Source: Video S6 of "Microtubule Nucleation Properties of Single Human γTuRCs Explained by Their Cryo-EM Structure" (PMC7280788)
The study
The authors purify the human γ-tubulin ring complex (γTuRC), the major microtubule nucleator in cells, from a HeLa Kyoto line expressing tagged GCP2. They fix it to a passivated glass surface through biotin and NeutrAvidin, add tubulin, and watch individual microtubules by TIRF microscopy. They also study the structure of the complex. No cells are filmed; this is a purified-protein assay.

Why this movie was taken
It belongs to tests of proteins that bind microtubule ends, here human chTOG. Three panels side by side: left, γTuRC alone; middle, γTuRC plus chTOG-mGFP; right, chTOG-mGFP without γTuRC. Tubulin is 10 µM pig brain tubulin, part of it labelled with CF640R (magenta; the left panel is shown in grey, presumably the same tubulin channel). chTOG-mGFP is 100 nM (green); 373 pM γTuRC was used for immobilization. γTuRC itself is not shown. Temperature 33°C; the clock (min:s) runs from 00:00 to 20:00, and zero is 2 min after the sample was placed at 33°C. 31 frames, so about 40 s apart if evenly spaced. Scale bar 20 µm.

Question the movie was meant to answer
How do the number and growth of microtubules over time compare among the three conditions?

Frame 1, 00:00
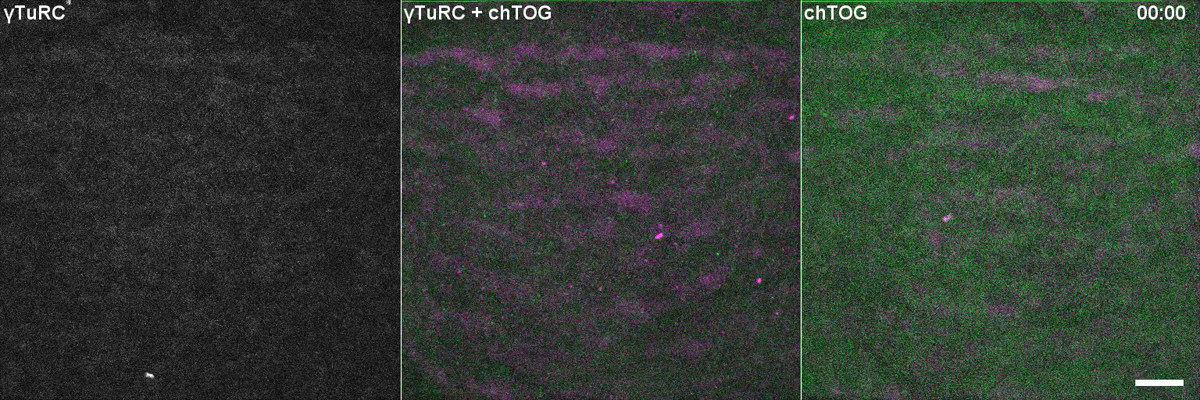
The human γTuRC is a cone-shaped ring that presents γ-tubulins as a template for αβ-tubulin. Known structures show about 14 γ-tubulins in an arrangement that fits the 13-protofilament microtubule imperfectly, so starting a microtubule remains slow even on the template. A successful complex caps the minus end and leaves the plus end free to elongate. chTOG belongs to the XMAP215 family, whose TOG domains bind tubulin and which, in other work, speed its addition at plus ends. Here the surface-held γTuRCs are invisible, so labelled tubulin in polymer reports their output. The three conditions ask whether chTOG makes γTuRC nucleate more often, makes microtubules grow faster, or both, and the γTuRC-free sample tests whether chTOG can start microtubules alone.

At clock zero, two minutes into warming, nearly all tubulin is still unpolymerised: every field shows diffuse signal and no long filaments. γTuRC alone and chTOG alone each have one obvious short tubulin-rich object a few micrometres long, while γTuRC plus chTOG has one similar object and several dots. These could be young microtubules or tubulin aggregates; only elongation will tell. chTOG-mGFP is mostly diffuse, with a few faint puncta beside γTuRC, so it marks no clear growing ends yet. The small excess of dots is too few to show synergy.

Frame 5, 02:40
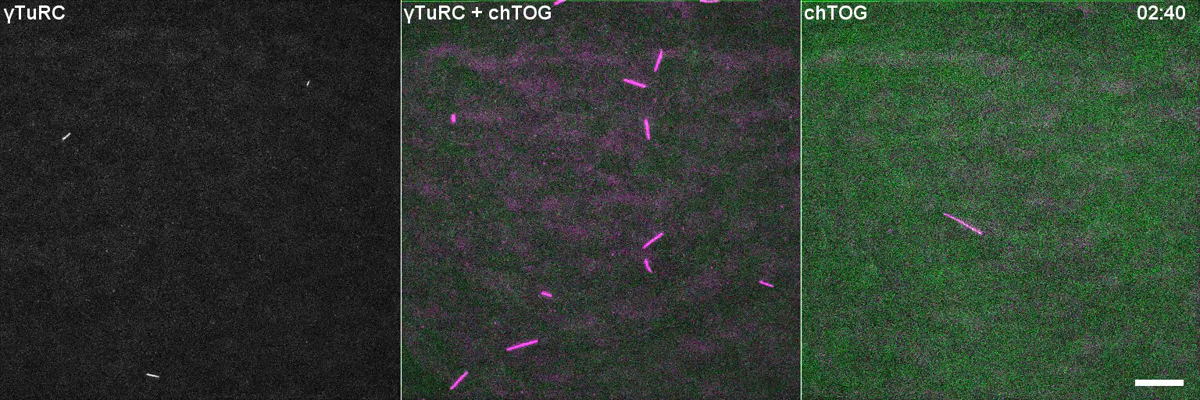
With both proteins present, γTuRC and chTOG are now producing microtubules far more effectively than either does alone. About ten tubulin filaments have formed beside γTuRC plus chTOG, with two more at the field edge, against two short filaments and a dot for γTuRC alone and one filament for chTOG alone. They appeared one after another rather than in a burst, as expected if each template must cross its own slow assembly barrier.

chTOG also speeds elongation. Its lone microtubule lengthened from about 4 to 17 µm, roughly 5 µm/min, and several beside γTuRC reached 9–13 µm, although one barely grew after 01:20. The oldest filament on γTuRC alone gained only 1–2 µm. Elongation thus identifies several early objects as microtubules.

chTOG probably delivers tubulin to nascent plus ends, helping weak γTuRC-templated assemblies survive; faster growth would also make them visible sooner. Clear chTOG enrichment at tips is not resolved.

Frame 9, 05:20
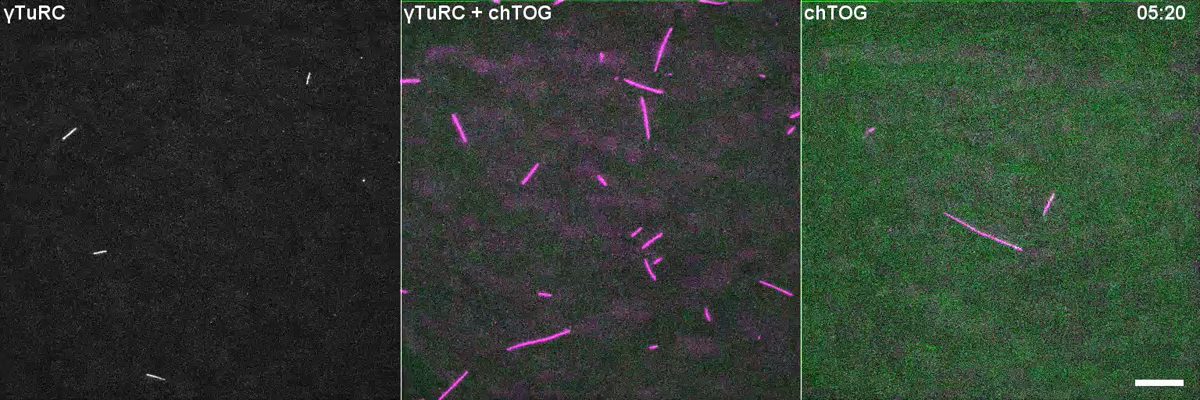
ΓTuRC plus chTOG keeps starting microtubules at a steady trickle: roughly eighteen now lie within the field, plus several at its edges, against four for γTuRC alone and two, plus a short third object, for chTOG alone. The templates are therefore not exhausted, while the rare γTuRC-free microtubules probably reflect spontaneous nucleation that chTOG stabilises.

chTOG still sets the pace of elongation. Microtubules on γTuRC alone gained about 3 µm (1 µm/min); several beside both proteins grew 3–5 µm/min, and the longest without γTuRC about 7 µm/min, reaching 35 µm. Several beside both proteins lengthen from one end only, as expected of a γTuRC-capped minus end and a free plus end.

chTOG does not abolish dynamic instability. Beside both proteins, one microtubule lost about 3 µm from one end and regrew from that end, and another shortened just before 05:20. Young microtubules swivel even without γTuRC, so pivoting alone does not prove a γTuRC tether.

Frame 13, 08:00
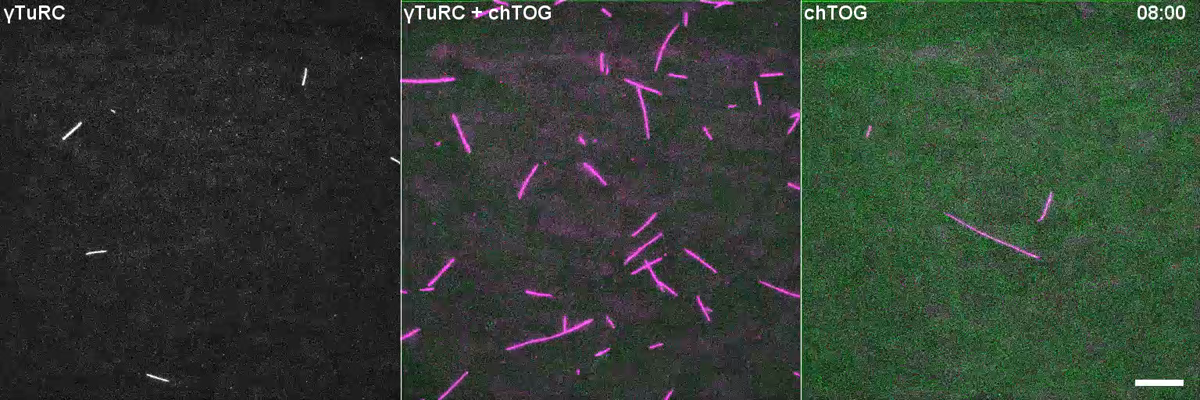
ΓTuRC plus chTOG is still gaining microtubules, and new starts now drive the difference. Its population has risen to about thirty-five in the field plus a dozen or so at the edges, while γTuRC alone added one short filament and one at the edge, and chTOG alone still has only three. Additions continued throughout, so unused templates probably remain.

Young chTOG-assisted microtubules can grow fast: one absent at 06:00 was about 6 µm long at 06:40 and 16–17 µm at 08:00, roughly 8 µm/min, with one end fixed. γTuRC alone kept near 1 µm/min. Elongation is uneven, however: the longest filament without γTuRC gained about 5 µm by 06:00, then only about 2 µm more. Fast growth of new filaments argues against tubulin depletion; pausing or altered end structure is possible.

Beside both proteins, one microtubule reached about 9 µm, then lost some 3 µm by 08:00, and a longer one fell from about 21 to 17 µm in the same interval: two catastrophes. T-shaped contacts are probably chance overlaps, since no branching factors were added.

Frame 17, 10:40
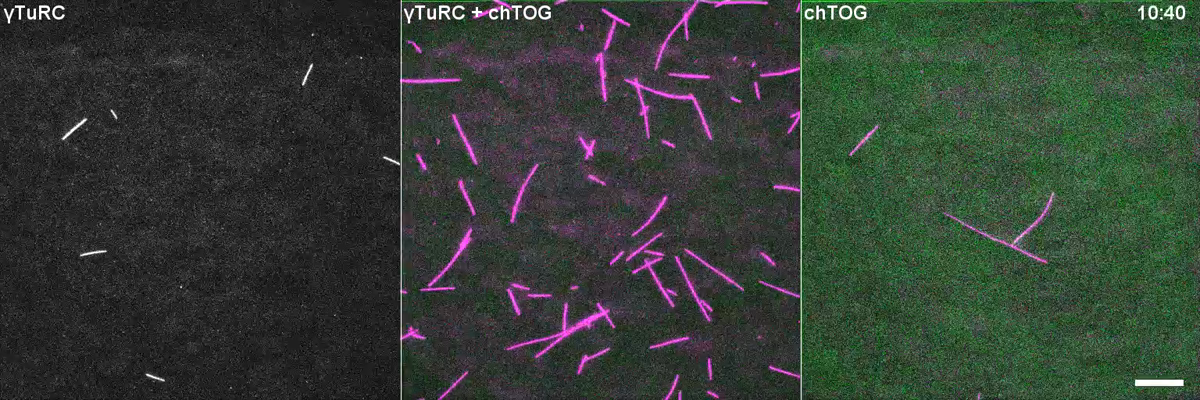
ΓTuRC plus chTOG keeps recruiting new templates: roughly sixty to seventy microtubules now, edges included, while γTuRC alone added none and chTOG alone still has three, plus a stub at the field edge. chTOG still speeds growth. Two microtubules beside both proteins extended 4–5 µm/min, mainly from one end, against about 1 µm/min on γTuRC alone.

Catastrophe and rescue are now common beside both proteins. One microtubule fell from about 11 to 5 µm by 08:40, then regrew to 9 µm; a neighbour fell from 20 to about 12 µm by 09:20 and recovered to 18 µm. Both regrew from surviving polymer, so these recoveries need no new nucleation. γTuRC alone is not exempt: its oldest filament stalled near 10.5 µm from 08:40, then lost about 2 µm by 10:40, a first shortening without chTOG.

The short object without γTuRC is confirmed as a microtubule: static near 4–5 µm until 08:40, it then reached about 16 µm. Its neighbour's doubling to about 26 µm between 09:20 and 10:00, and a roughly 35 µm filament appearing beside both proteins after 10:00, are too abrupt for elongation. Probably existing polymer entered the evanescent field, or annealed; not every appearance is surface nucleation.

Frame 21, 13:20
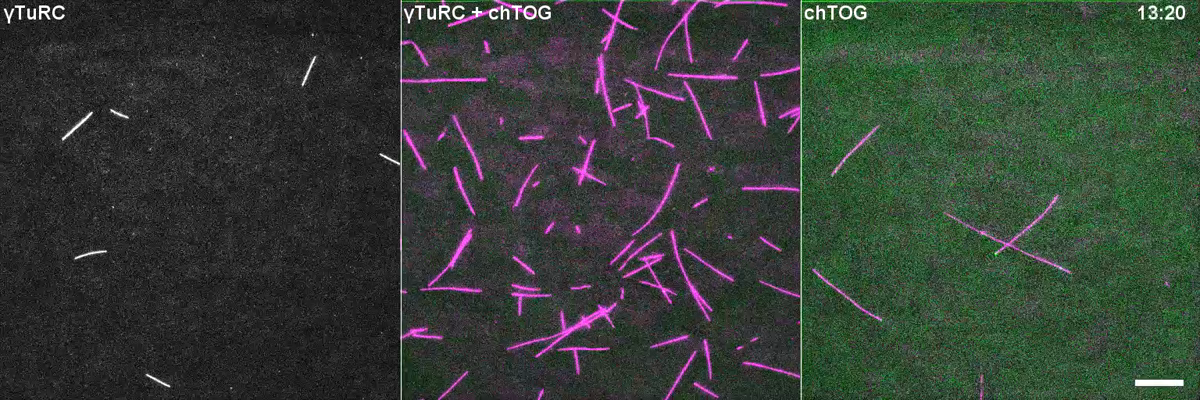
ΓTuRC plus chTOG keeps firing unused templates: roughly eighty to ninety microtubules now, edges included, while γTuRC alone added none. One newcomer, absent at 11:20, reached about 5 µm by 12:00 and 10 µm by 13:20, and several other short ones followed.

Loss is also faster. Between 12:40 and 13:20 a microtubule that had grown to about 30 µm lost roughly 10 µm from the end it had been extending, while its other end stayed put; a neighbour fell from about 13 to 3–4 µm. This fits catastrophe at a free plus end, probably after loss of its GTP-tubulin cap, with the minus end held.

chTOG alone still elongates microtubules at about 3–4.5 µm/min, against 1–1.7 on γTuRC alone, where the filament that had shortened is regrowing from its remaining length. Without γTuRC, one microtubule has grown across its neighbour, supporting chance overlap over branching. Another appeared by 12:00 already about 20 µm long, too abrupt for surface elongation; it probably nucleated in solution and landed, so this field's count overstates surface nucleation.

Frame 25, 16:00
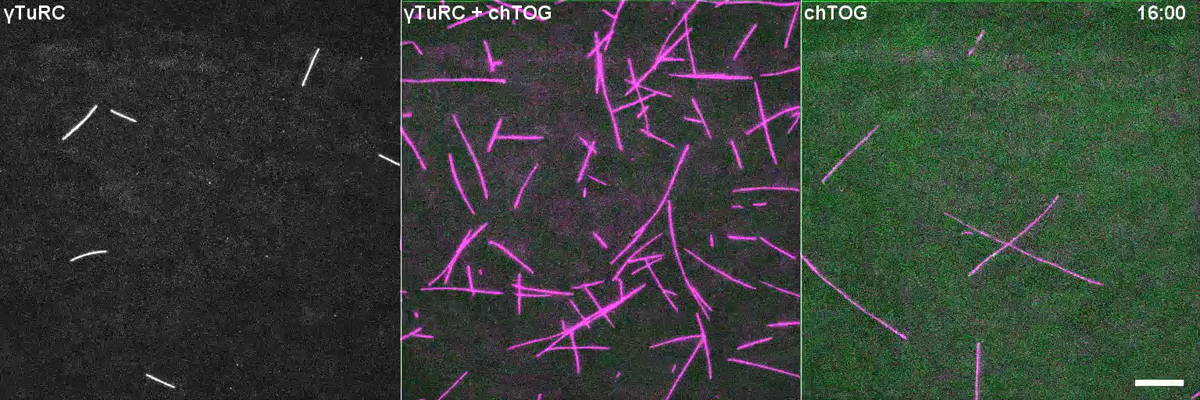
ΓTuRC plus chTOG now loses young microtubules while still starting new ones, so the net gain in number is slower and crowding makes counts rough (about eighty to ninety). One short filament, about 7 µm at 14:00, was gone by 14:40, probably after catastrophe without rescue. Another fell from about 21 to 14 µm by 15:20, then regrew about 3 µm. Its crossing partner lost some 12 µm from one end between 15:20 and 16:00, far faster than growth.

Surviving microtubules remain polar: one doubled from about 10 to 19 µm with one end fixed, fitting a γTuRC-held minus end. It and a neighbour growing from its own start met in a T, showing directly how unbranched filaments make such contacts.

Without γTuRC, chTOG still drives growth at about 2–5 µm/min. One of its microtubules lost about 2.5 µm between 14:00 and 14:40, then regrew, so catastrophe and rescue occur here too. A filament entering from the field edge grew steadily, one new short filament settled from 14:00 and another appeared by 16:00. γTuRC alone added no microtubules; its existing ones gained about 1 µm/min without visible shortening in this interval. Continued growth in all three conditions argues against severe tubulin depletion.

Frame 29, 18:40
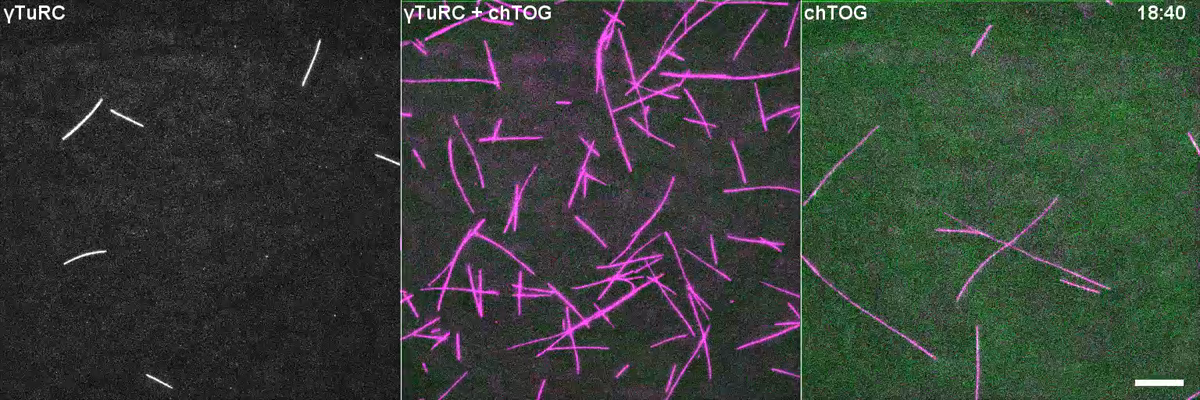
ΓTuRC plus chTOG now combines continued nucleation with frequent catastrophe, so individual microtubules turn over while the population stays dense. Several short newcomers appear late. A seed about 2 µm long at 16:00 reached some 19 µm by 18:40, roughly 6 µm/min, with one end fixed as expected of γTuRC anchorage. A long neighbour grew until 17:20, then lost about 12 µm from its growing end. Another microtubule lost a similar length between 18:00 and 18:40. With strong growth nearby, these losses more likely reflect individual GTP-cap failures than general tubulin exhaustion.

The single-protein fields show the same instability. On γTuRC alone the oldest filament dropped from about 13.5 to 11 µm by 16:40 and then regrew, while the others gained about 1–2 µm/min; none was clearly added. With chTOG alone the longest microtubule lost about 7 µm from its growing end between 17:20 and 18:00, then resumed growth from the remaining polymer.

Otherwise chTOG alone drives growth at about 3–6 µm/min. The short filament seen at 16:00 gained roughly 10 µm, and three more appeared, two of them at the field edges; the third was already about 11 µm long at 18:00, so it probably landed from solution.

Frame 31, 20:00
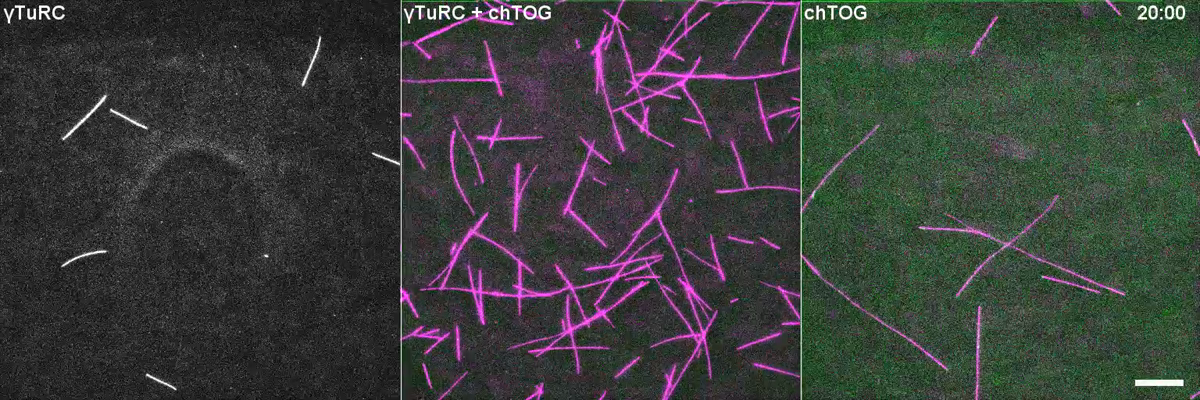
ΓTuRC plus chTOG ends with close to a hundred microtubules, crowding making this approximate, as catastrophes now offset much of the growth and new starts. Beside both proteins, one microtubule extended until 19:20, then lost about 12 µm from that growing end by 20:00, and a short one, some 5 µm long, vanished. Others gained 4–8 µm/min from one end, and one grew straight into its neighbour, making another unbranched T. A dot became a short filament about 3 µm long, probably a late nucleation.

γTuRC alone may finally have fired another template: a faint tubulin spot brightened and lengthened to nearly 2 µm, a plausible nascent microtubule. Its established filaments grew about 0.5–1.5 µm/min. The faint arc here is probably background light, not polymer.

chTOG alone mostly kept elongating microtubules at about 4.5–6 µm/min without clear newcomers, but one of its crossing pair lost about 5 µm by 19:20 and then regrew about 3 µm. Overall, chTOG accelerates growth with or without γTuRC, but the roughly tenfold or greater excess in number needs both, consistent with chTOG promoting nucleation from the γTuRC template.

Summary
ΓTuRC templates microtubules by presenting γ-tubulin to incoming αβ-tubulin, but the template alone rarely fires. At 00:00 tubulin was almost entirely unpolymerised in all three conditions. With chTOG added, γTuRC had started about ten microtubules in the field by 02:40 and, edges included, sixty to seventy by 10:40, eighty to ninety by 16:00 and close to a hundred by 20:00. They appeared one after another, as expected if each template crosses its own slow barrier. chTOG probably helps by strengthening weak early assemblies; with frog γTuRC, its relative XMAP215 acts by strengthening the bond between γ-tubulin and αβ-tubulin [PMC7338055]. γTuRC alone reached six microtubules plus one late spot, and chTOG alone about eleven, edges included, some probably landed from solution.

chTOG also sped elongation, typically to 3–8 µm/min against 1–2 on γTuRC alone. Growth was mainly from one end. Beside both proteins, catastrophes were seen from early on and became common after 08:00; some microtubules were rescued and others vanished. A few shortenings with regrowth also occurred in each single-protein field.

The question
The movie answers clearly for number. γTuRC plus chTOG makes roughly nine to fifteen times more microtubules than either protein alone; 05:20, 10:40 and 16:00 show the gap opening, and crowding makes later counts approximate. This is more than the sum of the separate outputs, supporting synergy in nucleation.

It answers partly for growth. chTOG clearly accelerates elongation with or without γTuRC: over 05:20–20:00 the γTuRC-only microtubules present from 05:20 grew from about 5–8 to 14–27 µm, while chTOG-grown ones extended several-fold faster. Whether γTuRC alters chTOG-driven growth is unclear, because the rates overlap and vary. Each condition is one field, and the movie does not reveal chTOG's mechanism: clear enrichment of chTOG at growing tips is not resolved.

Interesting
1. Without γTuRC, microtubules also grew with one end fixed: the long central one and its crossing partner each kept one end in place from 05:20 to 16:00. One-ended growth therefore fits slow minus ends generally and does not prove γTuRC capping, as earlier notes leaned toward, although spontaneously nucleated microtubules grew from both ends at higher tubulin in another study [PMC7338055]. Fairly sure. Label γTuRC and mark polarity.

2. Beside both proteins, the population rose by about six microtubules per minute until 10:40, then more slowly, while total polymer roughly doubled from 10:40 to 20:00. In the companion tubulin series, γTuRC alone at 12.5 µM kept adding microtubules and ended with somewhat more than chTOG gave at 10 µM. Catastrophe, crowding or falling tubulin may slow the later count; a shortage of templates is less likely, if densities match. Moderately sure. Track every birth and loss at several γTuRC densities.

3. Shortening occurred in all three conditions: twice in the oldest microtubule on γTuRC alone (about 2–3 µm each, by 10:40 and 16:40) and in several with chTOG alone (up to about 7 µm, at 18:00). chTOG is thus not required for catastrophe. It might still change how often catastrophe occurs or how much is lost, but the single-protein fields hold too few microtubules to compare. Unsure. Measure catastrophes per minute of growth, with GMPCPP seeds and varied chTOG.

